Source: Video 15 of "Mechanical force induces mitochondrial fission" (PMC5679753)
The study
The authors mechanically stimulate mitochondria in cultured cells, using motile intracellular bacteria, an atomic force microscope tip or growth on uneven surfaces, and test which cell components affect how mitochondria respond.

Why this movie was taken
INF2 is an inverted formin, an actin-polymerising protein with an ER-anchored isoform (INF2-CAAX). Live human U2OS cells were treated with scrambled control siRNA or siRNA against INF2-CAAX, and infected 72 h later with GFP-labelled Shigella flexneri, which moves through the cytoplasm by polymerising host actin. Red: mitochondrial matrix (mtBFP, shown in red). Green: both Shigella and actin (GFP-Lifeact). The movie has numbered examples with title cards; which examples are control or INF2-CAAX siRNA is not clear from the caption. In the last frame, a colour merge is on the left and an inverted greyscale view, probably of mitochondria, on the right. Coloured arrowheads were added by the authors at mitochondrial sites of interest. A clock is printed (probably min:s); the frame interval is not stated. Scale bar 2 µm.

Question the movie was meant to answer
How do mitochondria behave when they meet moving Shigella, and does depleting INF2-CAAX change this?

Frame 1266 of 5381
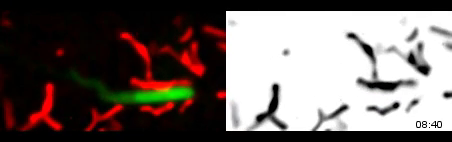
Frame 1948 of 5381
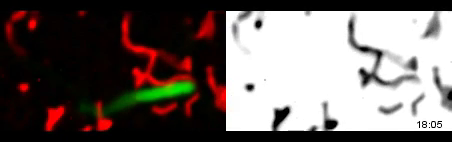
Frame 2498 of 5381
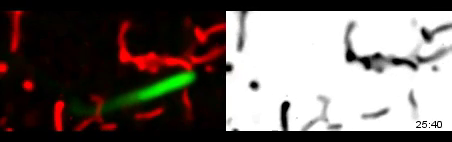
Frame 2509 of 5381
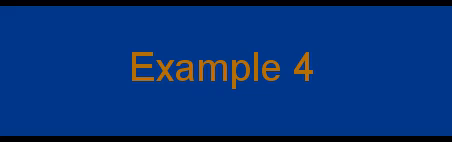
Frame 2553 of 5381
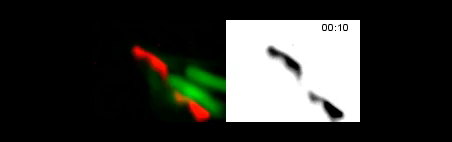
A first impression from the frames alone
One link at the loaded tip loses and regains matrix signal repeatedly. Seen: the strand appears around the tip from about 15:05 and is clear at 16:40. It is lost by 18:05, present at 18:50 to 23:05 and absent by 24:05 to 25:10, always at the same place by the tip. Inference: either a sustained push sets up repeated cycles of fission and fusion at one site, or a single membrane tether survives and empties and refills with matrix. The second reading would mean that matrix gaps overcount divisions throughout the movie.

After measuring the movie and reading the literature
Pressed mitochondrial bridge fades and returns twice
At one spot where a bacterium pressed on a mitochondrion for many minutes, the thin bridge around its tip went dark and came back twice before staying dark, so a dark gap in the matrix dye may not always mark a lasting cut.

First, what is missing. No membrane marker, photobleaching or DRP1 test exists for this link, and I did not count links without bacteria. So the cause is open, and everything below rests on one link.

In Example 3 a rod-shaped bacterium pushes into a mitochondrion, stalls, and is wrapped at its tip by a thin strand. The first reader said that the strand loses and regains its matrix dye at one place. That is seen: 1 link, 3 losses, 2 returns. It is present at 7:36-8:13, gone from 8:20 to about 14:55, back from 15:03, nearly gone at 17:40-18:15, back until 23:15, and gone by about 24:14. The 40-second second loss may be only deep dimming, because some red signal remains.

A dark matrix gap can be a cut or a squeezed, continuous tube. For a surviving tube: the lower piece stays by the tip, and the bridge returns as a dim arc, not as two bright ends that meet. At 1 measured site in Video 3, in cells lacking DRP1, the signal also goes 121, 10, 73, 16, then above 100. The paper saw no bacteria-induced fission in those cells. So matrix signal can go and return at a pressed site without the usual cutting protein. Video 6 shows outer membrane running through faint matrix before fission.

Against it: the two ends creep together for about three minutes before the first return, as fusion would give, and such pairs are common elsewhere. Field brightness falls by about a quarter, and the upper piece dims, just before that return, so a depth change is possible. The lower piece reorients at the second loss. The last loss may be a real cut. I could not show that the rod's push times the cycle. A full fission and fusion cycle is unlikely for the 40-second dip; for the long gap I cannot decide.

The paper shows thinning with recovery in DRP1-deficient cells (Fig. 1C), and its text describes matrix-free but continuous tubes under high MFF. The nearest known work is repeated reversible inner-compartment constriction at fixed sites (PMC5472732). Left as new is one case under a stalled bacterium, where a 6.5-minute gap closed again. The passages read do not report it, and the arrowheads mark a neighbouring gap. It does not show that the paper's fission counts are wrong. Matrix and outer membrane imaged together at a stalled rod would decide.

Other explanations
1. Fission at 8:20, fusion about 15:00, final fission 23:30-24:10: about 35% for the long gap. For: 6.5 min dark, converging ends, fission-then-fusion common in other cells (PMC3359327). Against: dim arc on return, piece stays by the tip. A full cycle within the 40-s dip: about 10%.
2. Focus or depth: the strand slides above or below the rod. About 25%. For: single displayed plane; the paper says tubules are pushed above or below bacteria; field signal and upper piece dim before the first return; the lower piece reorients at the second loss. Against: no field sharpness drop at the second loss.
3. Display clipping makes a dim link look absent. Surely contributes to the second loss in the grey panel; cannot alone explain the red fall from 59-79 to the long-gap level.
4. A separate mitochondrion passing by: under 10%; the arc joins both flanks each time.
5. Rod push sets the cycle: not established. Tip at 187.5 px (15:48), 193 (17:39), 189.8 (18:46) fits one cycle, but over the recording rho -0.51 with circular-shift p 0.13; 14-25:40 min p 0.28; 14-20 min rho -0.05, p 0.78.

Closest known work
Nearest: PMC5472732 (opened, passages): repetitive, reversible constriction of the mitochondrial inner compartment at conserved sites, independent of the outer membrane, increased by Drp1 inhibition. Same: repeated matrix loss and return at one place. Differs: spontaneous, calcium-driven, mainly neurons. Left as new: one case at a site under a stalled bacterium, with a 6.5-min gap that closed.
PMC10998583 (opened, passages): pulling force draws out matrix-free outer-membrane tubules that divide or retract. Differs: optogenetic pulling; no repeated emptying and refilling in the passages read.
PMC3359327 (opened, passages): fission then fusion is the commonest sequence in HeLa cells. Supports the rival. Differs: no load, not shown at one site.
PMC9725753 (not opened; abstract opening only): fission and fusion machineries share ER-contact nodes.
PMC5679753 (source, opened, passages): thinning with recovery without DRP1.

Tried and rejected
Tip position as driver: fits the 17:40-18:46 cycle only; forward position not significant in any window (p 0.13, 0.28, 0.78). The vertical coordinate correlates in 14-20 min (rho -0.46, shift p 0.0) but not in longer windows (p 0.63, 0.99); one of six tests, slow drift likely.
Lower-piece signal as a measure of refilling: it nearly doubles between about 9:05 and 14:18, while the link is dark. Rotation, focus or hidden exchange could do this, so it is not used as evidence.
Component gap distance at threshold 50: 11-13 px while the dim arc appeared (14:18-15:25) but up to 16.5 px earlier, and it jumps when pieces touch neighbours. Supports the dim arc weakly.
Earlier claim that field signal never changes near a return: withdrawn; it falls just before the first return.
General overcounting of divisions: not shown. One link, not the one marked by the authors, gives no rate.
Not done: links without a bacterium, so the first reader's refutation test stays open.

